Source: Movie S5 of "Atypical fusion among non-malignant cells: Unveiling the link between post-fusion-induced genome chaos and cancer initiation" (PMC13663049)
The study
The authors co-culture two populations of non-transformed human breast epithelial cells (M13SV1), one carrying histone H2B-GFP and the other H2B-mCherry, and use drug selection to pick hybrid clones that arose by spontaneous cell fusion and carry both labels. They follow the clones from early (4–6) to late (20–22) passages.

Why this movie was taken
It belongs to a set of live recordings used to track the fates of single hybrid cells and their daughters. It is one field, apparently phase contrast overlaid with green and orange fluorescence from the Incucyte system (20× objective). H2B marks chromatin, so nuclei and chromosomes carry the colour; GFP and mCherry together look yellow to orange. For these recordings cells were synchronized with a double thymidine block, released for 6–8 h, then imaged every 15 min for up to 72 h. The clone, passage, exact duration of this file and scale are not stated; no clock or scale bar is visible in the frames supplied.

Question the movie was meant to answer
How do individual hybrid cells behave through interphase and mitosis, and what cells result?

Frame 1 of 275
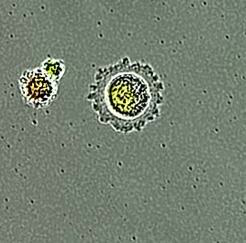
The central cell is a likely hybrid of two M13SV1 breast epithelial cells: its chromatin carries H2B-GFP and H2B-mCherry together, as expected when two parents fuse and pool their genomes. Such a cell starts with extra chromosomes and probably extra centrosomes. Normally a cell replicates its DNA, condenses it, aligns it on a bipolar spindle and splits it between two daughters. The movie tests whether a hybrid can do this, or instead divides into several cells, fails cytokinesis or dies. Thymidine release should have put many cells in late S or G2 phase, but the frame alone cannot confirm the stage here.

At present the cell appears to be in interphase and only partly spread. Its thick, rounded body sits within a thin, ruffled skirt of cytoplasm, probably an actin-driven lamellipodium gripping the substrate all round without a leading edge. The double-labelled chromatin fills a broad, off-centre area with no metaphase plate or separated sets, though overlay texture hides whether this is one nucleus or several. Beside it, a compact, rough-surfaced cell with stronger H2B-mCherry touches a smaller body with mainly H2B-GFP. Neither is spread, so they may be poorly attached or dying; later frames must decide.

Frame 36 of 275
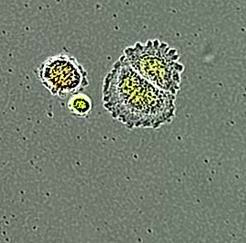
The hybrid has gone through mitosis and made two unequal daughters, both keeping double-labelled chromatin, so it can split its pooled genome at least once. It withdrew its lamellipodium and became a tight sphere, as cells do when cortical myosin tension rises and adhesions loosen, giving the spindle room. It stayed round for 3 to 3.5 h at the stated interval, longer than the roughly one hour usual in diploid cells; slow alignment of extra chromosomes is a possible reason. The sphere then cleaved within a frame or so into a larger body that spread at once and a smaller one that stayed round and was carried along its edge. Label briefly bridged the neck between them. Plate and anaphase were not resolved. Their border was unclear for about an hour and then sharpened, which favours completed cytokinesis, though a thin bridge could persist. The larger daughter's chromatin covers roughly 1.3 to 1.5 times the area of the smaller one's; its elongated, patchy shape might be two nuclei or one lobed nucleus.

I suggested the neighbours might be dying, but the H2B-mCherry-rich cell has enlarged and ruffles, so it is probably alive. The small, mainly H2B-GFP cell has moved around it and is now round and compact, either entering mitosis or detaching.

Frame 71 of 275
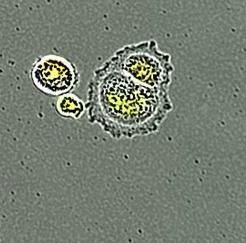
The two daughters are in interphase and growing as a pair, with no sign of a second mitosis over roughly 9 h at the stated interval. They stay pressed together inside a shared ruffled rim. Their border faded midway and then sharpened again, so they probably remained separate cells and only overlapped more, though a residual bridge is not excluded. Their bodies have thickened and filled with dense granules, probably vesicles or vacuoles, reflecting either growth or stress. The larger daughter's chromatin still spreads as a broad, patchy band, leaving its nuclear number unresolved.

The H2B-mCherry-rich neighbour has withdrawn its ruffles and become smooth and bright-edged, with its label concentrated centrally and more H2B-GFP evident, so it may also be a hybrid. Mitotic rounding is likely, but detachment could look the same without a visible plate. The small neighbour stayed round for hours without dividing and now looks irregular, which weakens my suggestion that it was entering normal mitosis; poor attachment or stress fits better.

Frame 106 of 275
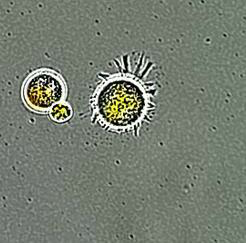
The larger hybrid daughter rounds up first, probably entering a second mitosis, and within one frame the smaller daughter is drawn into it, so the two probably fuse. For hours both stay spread with a visible border. Then the larger one alone becomes a smooth dome while its sister remains flat and ruffled beside it; 15 min later, at the stated interval, the two form a single teardrop, and 15 min after that one sphere. Retraction fibres radiate from it, longest where the smaller daughter had spread, and mark old adhesions that normally guide respreading. The chromatin acts as a natural tag: the smaller daughter's nucleus had become richer in H2B-mCherry than its sister's (mCherry-to-GFP ratio in the overlay about 1.1 against 0.9), and in the sphere the two values are replaced by one of about 1.0. That fits mixing of both sets in shared cytoplasm, though two stacked cells could also average out in projection. I favoured completed cytokinesis; either a lingering bridge reopened or the membranes re-fused as the mitotic cortex pulled. One mitosis would then hold both chromatin sets and extra centrosomes. No plate is visible, so spindle polarity cannot be read.

The H2B-mCherry-rich neighbour has stayed round for nearly 9 h without dividing, so normal mitosis is unlikely; mitotic arrest or poor attachment fits better. The small cell's irregular protrusions disappeared, and it now sits round against this neighbour, undivided.

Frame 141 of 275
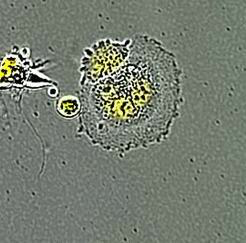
The fused hybrid sphere cleaves, but incompletely, and leaves one very large cell with several chromatin patches and one much smaller cell. It stays round for about 3 h at the stated interval, as long as the first mitosis, then a furrow indents one side and within a frame divides it deeply into lobes that each hold chromatin. Only one small rounded body pinches off; the rest respreads at once as a single broad lamella, so another furrow probably regressed. The separate patches then point to several nuclei, and a multipolar spindle is plausible, though no anaphase figure is resolved. The furrow is good evidence that this was mitosis. Both products carry nearly the same mCherry-to-GFP ratio (about 0.93 to 1.0), between those of the two daughters that went in, so release of an unchanged, stacked or engulfed daughter is unlikely. The sphere was also about 1.8 times the volume of the first mitotic one if both were true spheres, as expected if two grown daughters pooled. The small cell stays round for hours, riding across its partner, and only now flattens, blebbing, against a sharp border.

The H2B-mCherry-rich neighbour blebs violently within one frame. Its chromatin becomes compact, brighter and pushed to one side, and its body shrinks to a dark spike. This looks like apoptosis after a prolonged rounded state. In drug-treated cells, long mitotic arrest ends in death or slippage (PMC4868679); here death is likelier. The small H2B-GFP-rich cell remains round and undivided.

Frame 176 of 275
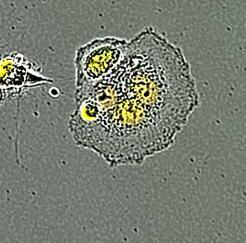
The large hybrid remains in interphase with its unequally divided genome: its chromatin now resolves into three stable patches around a granular centre, so several nuclei are likelier than one lobed nucleus. Mitosis without complete cytokinesis, possibly multipolar, would leave this state. All three patches shift toward H2B-mCherry, the smallest most, while the smaller hybrid's nucleus keeps its label balance in the same frames. A global overlay change is therefore unlikely; different synthesis or turnover of the two histones in this cell could explain it.

The smaller hybrid cell stops blebbing midway, as a thin lamella replaces the blebs, suggesting that actin-driven spreading has overtaken cortical contraction. Its thick oval body stays sharply bounded, but the seam between the two lamellae has faded. Overlap is likely; partial enclosure by the large cell is possible.

The small H2B-GFP-rich cell stays outside until a late, rapid change: it meets the lamella, briefly tethered by a thread toward the neighbour, then lies within the large cell's outline, smaller and with its label in a crescent. Engulfment of a dying cell is plausible, but it may simply sit on top. The blebbed neighbour becomes almost motionless by mid-interval, with the same spike and chromatin mass from hour to hour, which supports death.

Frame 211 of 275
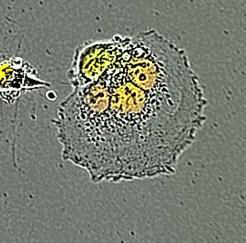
The large hybrid is a multinucleate interphase cell: its three H2B-labelled patches sharpen into rounded nuclei of unequal size with visible borders and dark bodies inside, probably nucleoli. This strengthens the case for chromosome segregation without complete cytokinesis and weakens a single lobed nucleus. The nuclei draw closer around the granular centre, perhaps held by microtubules and dynein near clustered centrosomes. They also look somewhat larger while the lamella broadens, which fits growth, DNA replication or simple flattening. No mitosis is seen over roughly 9 h.

The small H2B-GFP-rich cell gives up its own outline and its labelled material joins the smaller hybrid. About 2 h in, its bright round border disappears and its label spreads into a speckled patch. Over the next hour or so this patch moves along the most H2B-mCherry-rich nucleus to the smaller hybrid and then cannot be told apart from it. The smaller hybrid loses its full rim at the same time, and its labelled area widens from about 440 to 770 pixels, more than the two added together. Fusion with the smaller hybrid, engulfment by it, or spreading beneath or over it would each look like this; flattening probably adds to the wider area. Detachment or simple lysis does not fit a patch that stays labelled as it moves.

I considered partial enclosure of the smaller hybrid, but a bright outer edge and a deepening notch now favour two overlapping cells; fusion or a cytoplasmic link with the large cell is not excluded.

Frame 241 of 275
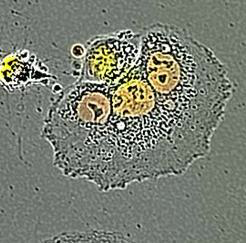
The large hybrid stays in interphase, with its three nuclei growing as separate compartments. Over about 7.5 h at the stated interval each becomes larger and rounder, by roughly 1.4 to 1.6 times in area, while the smaller hybrid's nucleus does not enlarge, so a focus or scale change is unlikely. DNA replication, nuclear import or flattening could each contribute. In the most H2B-mCherry-rich nucleus, the dark bodies become one large, irregular body, probably by nucleolar fusion; the middle nucleus keeps many small ones. The nuclei may therefore differ in chromosome content or activity despite apparently sharing cytoplasm.

I suggested clustered centrosomes were holding the nuclei together, but their arc now opens, which weakens that idea. Granules, probably vesicles, spread outward, and no mitosis is seen.

The smaller hybrid flattens further as clefts sharpen on both sides, favouring a separate cell. A faint, speckled H2B-GFP haze still reaches toward the middle nucleus, so overlap or a cytoplasmic link remains possible. Its label balance matches neither hybrid's nuclei but resembles that of the small H2B-GFP-rich cell that joined here earlier, so the haze is probably that cell's histone or chromatin. The blebbed neighbour is unchanged and probably dead.

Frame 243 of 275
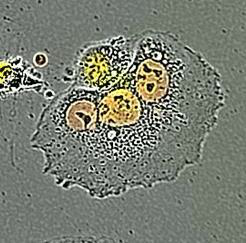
The large hybrid remains in a stable, multinucleate interphase, and nothing over this roughly half hour suggests entry into mitosis. Its three nuclei keep their sharp borders and separate H2B-labelled chromatin, and the dark bodies inside, probably nucleoli, keep their distinctive arrangements. Approaching mitosis would normally bring chromatin condensation, nucleolar loss and rounding, but the lamella stays broad.

The nuclei do move slightly together, sliding past the nearly stationary smaller hybrid, while the cell's edge reshapes unevenly. Cytoskeletal forces probably shift nuclei and cytoplasm as one mass. Granules beside one outer nucleus line up in short radial rows, perhaps along microtubules, though this is brief.

The smaller hybrid stays flat, and its clefts continue as a thin seam through the speckled H2B-GFP haze, favouring overlap over shared cytoplasm. A small round body leaves its edge toward the H2B-mCherry-rich neighbour, moving fastest in the second step. It is probably a loose dead cell or fragment carried passively, not a new daughter.

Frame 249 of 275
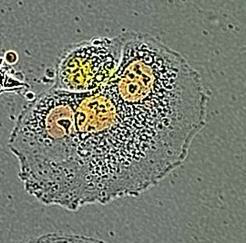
The large hybrid is still in multinucleate interphase, but it is rearranging its interior, probably by microtubule motors and actin flow. At first its granules sit in a dense pool below the middle nucleus. Within about 45 min at the stated interval they thin out there and gather beside the next nucleus, while others scatter into the advancing lamella on the opposite side. The trailing margin becomes smoother and straighter, suggesting a mild polarity, although most of the apparent travel is field drift shared with the neighbour.

The outer nucleus nearest the smaller hybrid gradually separates from the middle one, while the other two stay pressed together. This further weakens the idea of one shared centrosome cluster. The nuclei barely change size and keep their nucleoli, though these reshape or turn with the nuclei, so prophase is unlikely.

The smaller hybrid's lower border sharpens and brightens, and most of the H2B-GFP haze now lies on its side. This favours a separate, overlapping cell, but a narrow link cannot be excluded.

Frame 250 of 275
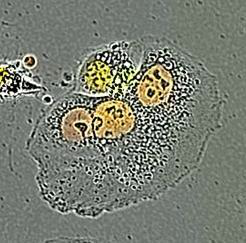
The large hybrid stays in multinucleate interphase, with no sign of approaching mitosis over one frame (about 15 min at the stated interval). Most of the apparent travel is field drift, since the neighbour and loose bodies shift almost equally. All three nuclei keep their borders, their spacing and their dark bodies, probably nucleoli. The large nucleolus-like body in the most H2B-mCherry-rich nucleus looks altered in outline, but one frame cannot separate remodelling from rotation or focus. Granules loosen a little further toward the thin lamella, continuing the cytoplasmic rearrangement, while its ruffled edge holds or advances slightly.

The smaller hybrid's nucleus is better defined, while the H2B-GFP haze stays between it and the large cell's outer nucleus, so the cells' relationship remains unresolved.

More of the neighbour is in view, and it keeps the compact, bright, double-labelled chromatin it has had since it blebbed. Its label balance changed when the chromatin compacted, so the "H2B-mCherry-rich" name fits only its earlier state. It is probably the fixed remains of a dead cell that carried both labels.

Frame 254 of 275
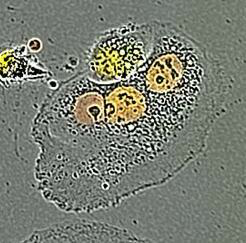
The smaller hybrid is contracting away from its larger partner, and this strengthens the case that it is a separate, overlapping cell. Over about an hour at the stated interval, its granular body becomes compact and domed. The bright seam beneath it lengthens until it curves round toward the large cell's outer nucleus, and the H2B-GFP haze that reached that nucleus draws back inside the new border. Cortical actomyosin tension and weakening adhesions probably drive this. Its nuclear edge blurs, but crowded granules above it could cause that; with no condensed chromosomes or plate visible, mitotic entry is possible but unproven, and stress or simple retraction could look the same.

The large hybrid stays in interphase, its three nuclei keeping their borders and nucleolus-like bodies. Allowing for drift, its ruffled side advances while the opposite margin draws in, leaving a thin strand like a retraction fibre. The mild polarity noted earlier is therefore strengthening, probably through actin assembly in front and adhesion release behind.

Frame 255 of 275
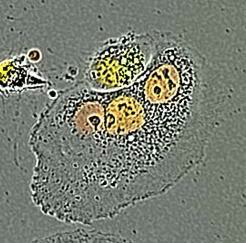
The smaller hybrid is still pulling away from its partner, which adds to the evidence that it is a separate cell. In one frame (about 15 min at the stated interval) its bright border joins into an almost unbroken arc past the large cell's outer nucleus, and the H2B-GFP signal lies inside it. Continued cortical contraction probably domes the body here. It is not yet a sphere, and granules hide its chromatin, so mitotic entry stays unproven.

The large hybrid remains in multinucleate interphase, with all three nuclei and their nucleolus-like bodies keeping their arrangement. Beyond the field drift shared with the neighbour, its ruffled lamella advances slightly, while granular cytoplasm and the outer nucleus draw inward on the opposite side. The thin trailing strand is no longer visible, perhaps because it detached or retracted. Actin assembly in front and actomyosin contraction with adhesion release behind would explain this, so the polarity noted earlier persists without sign of division.

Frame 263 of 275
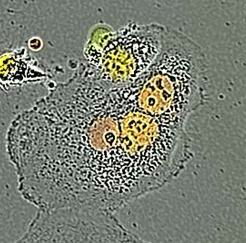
The large hybrid stays in multinucleate interphase but makes contact with another cell. A broad lamella from a newcomer approaches its ruffled side, fine projections appear between them about an hour in, and their edges then form one broad junction. In other epithelia, such contact starts cadherin adhesion; overlap or fusion cannot be excluded, as no nucleus or label from the newcomer is visible. Granules spread into the lamella beside the H2B-mCherry-rich nucleus. The trailing edge first pulls taut and straight, leaving fine retraction fibres, then bows inward between remaining attachments, probably through continued actomyosin tension. The outer nucleus, which I described as separating, moves back toward the middle one, so that gap was temporary.

The smaller hybrid's bright rim fades as it flattens again, and its nucleus stays discrete with dark bodies inside, making mitotic entry less likely. Late on, over about 45 min, a smooth rounded body rich in H2B-GFP and poor in H2B-mCherry swells from its free edge. No division preceded it. Its label resembles the H2B-GFP haze that had drawn back into this cell, and hence the small H2B-GFP-rich cell that joined it earlier, so it is probably that cell's material bulging out. Its even, granule-free signal suits leaked histone in a blister better than a compact nucleus, but a fragment or hidden small cell remains possible.

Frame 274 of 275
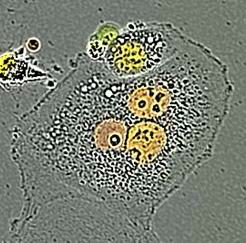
The large hybrid stays in multinucleate interphase but reverses its mild polarity within about 3 h. The margin that had bowed inward refills early with a broad, rounded lamella, and granules follow around the outer nucleus. The formerly advancing side draws in and straightens, probably as actin assembly and actomyosin tension switch sides. The outer nucleus moves inward, so the three nuclei form a compact triangle, each keeping its border and nucleolus-like bodies; none shows condensation. Bright round vesicles enlarge and multiply late on, perhaps lipid droplets or vacuoles from macropinocytosis or stress.

The cell below keeps a faint, arched border where it meets the hybrid, favouring adhesion or overlap over fusion.

The smaller hybrid contracts again, with a bright seam returning beneath its vesicle-filled body, but its nucleus remains discrete. The H2B-GFP-rich body stays attached at similar size beside a rounding granular lobe. An ordinary bleb, which usually retracts within minutes, is now unlikely; a stable blister, fragment or small cell remains possible.

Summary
The central cell carried both H2B-GFP and H2B-mCherry, as expected for a hybrid with two pooled genomes. Times assume 15 min per frame. It was round from about 1 to 4 h, then cleaved into two unequal daughters that kept both labels and spread side by side. At about 25 h the larger daughter rounded first; within one frame the smaller was drawn into it, and they formed one sphere. After about 3 h a furrow split the sphere into lobes, but only one small cell pinched off. The rest respread as one large cell whose chromatin patches resolved, from about 44 h, into three nuclei that grew in one cytoplasm without visible mitosis to 68 h. The probable route is fusion of sister cells at mitotic entry, then chromosome segregation with incomplete cytokinesis. The round neighbour blebbed at about 30 h, compacted its chromatin and stayed almost motionless, so it probably died. A small H2B-GFP-rich cell lost its outline at about 45 h and its label merged with the smaller hybrid. The large cell's lamella advanced and reversed, and late on it touched a newcomer and accumulated vesicles.

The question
The movie answers much of it. This hybrid divided once into two unequal daughters (frames 17–36), which then joined (frames 101–104) and divided again into a trinucleate large cell and a small mononucleate partner (frames 116–141). The furrow, and a rounding as long as the first, make the second event a mitosis. Joining is supported by label: the daughters' mCherry-to-GFP ratios were about 0.9 and 1.1 before, about 1.0 in the sphere, and similar in both products. Stacking followed by release of an unchanged cell is therefore unlikely. No plate, anaphase or spindle was resolved, so multipolarity is unproven, as is whether the membranes fused or an old bridge reopened. The long multinucleate interphase lasted to the end, but the movie cannot tell permanent arrest from a slow cycle.

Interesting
First, sister cells joined just as one entered mitosis, pulling an apparently interphase partner and its nucleus into the division. Confidence in joining is moderate to high, in membrane fusion lower. In other human cells, regression of cytokinesis is a main source of multinucleate cells and extra centrosomes (PMC4891019). A membrane marker, tubulin and centrosome labels, and photoactivated dye passed between daughters would test the route here.

Second, the three nuclei diverged despite apparently shared cytoplasm. All shifted toward H2B-mCherry (ratio about 0.9–1.0 to 1.3–1.7), one most strongly, while the smaller hybrid stayed near 1.0, so display scaling is an unlikely cause. That nucleus consolidated its dark bodies into one rounded body, while the middle nucleus kept several. They may differ in chromosome content, histone import or ribosomal gene activity. Raw intensities, transgene and rDNA FISH, nucleolin staining and RNA labelling would help.

Third, the small H2B-GFP-rich cell may have fused with, or been engulfed by, the smaller hybrid. A speckled haze with similar label lingered there for hours, and an H2B-GFP-rich body bulged from the same cell at about 65 h. That these share one source is plausible but unproven. A membrane dye, DNA dye, lamin staining and optical sectioning would distinguish fusion, engulfment and overlap.

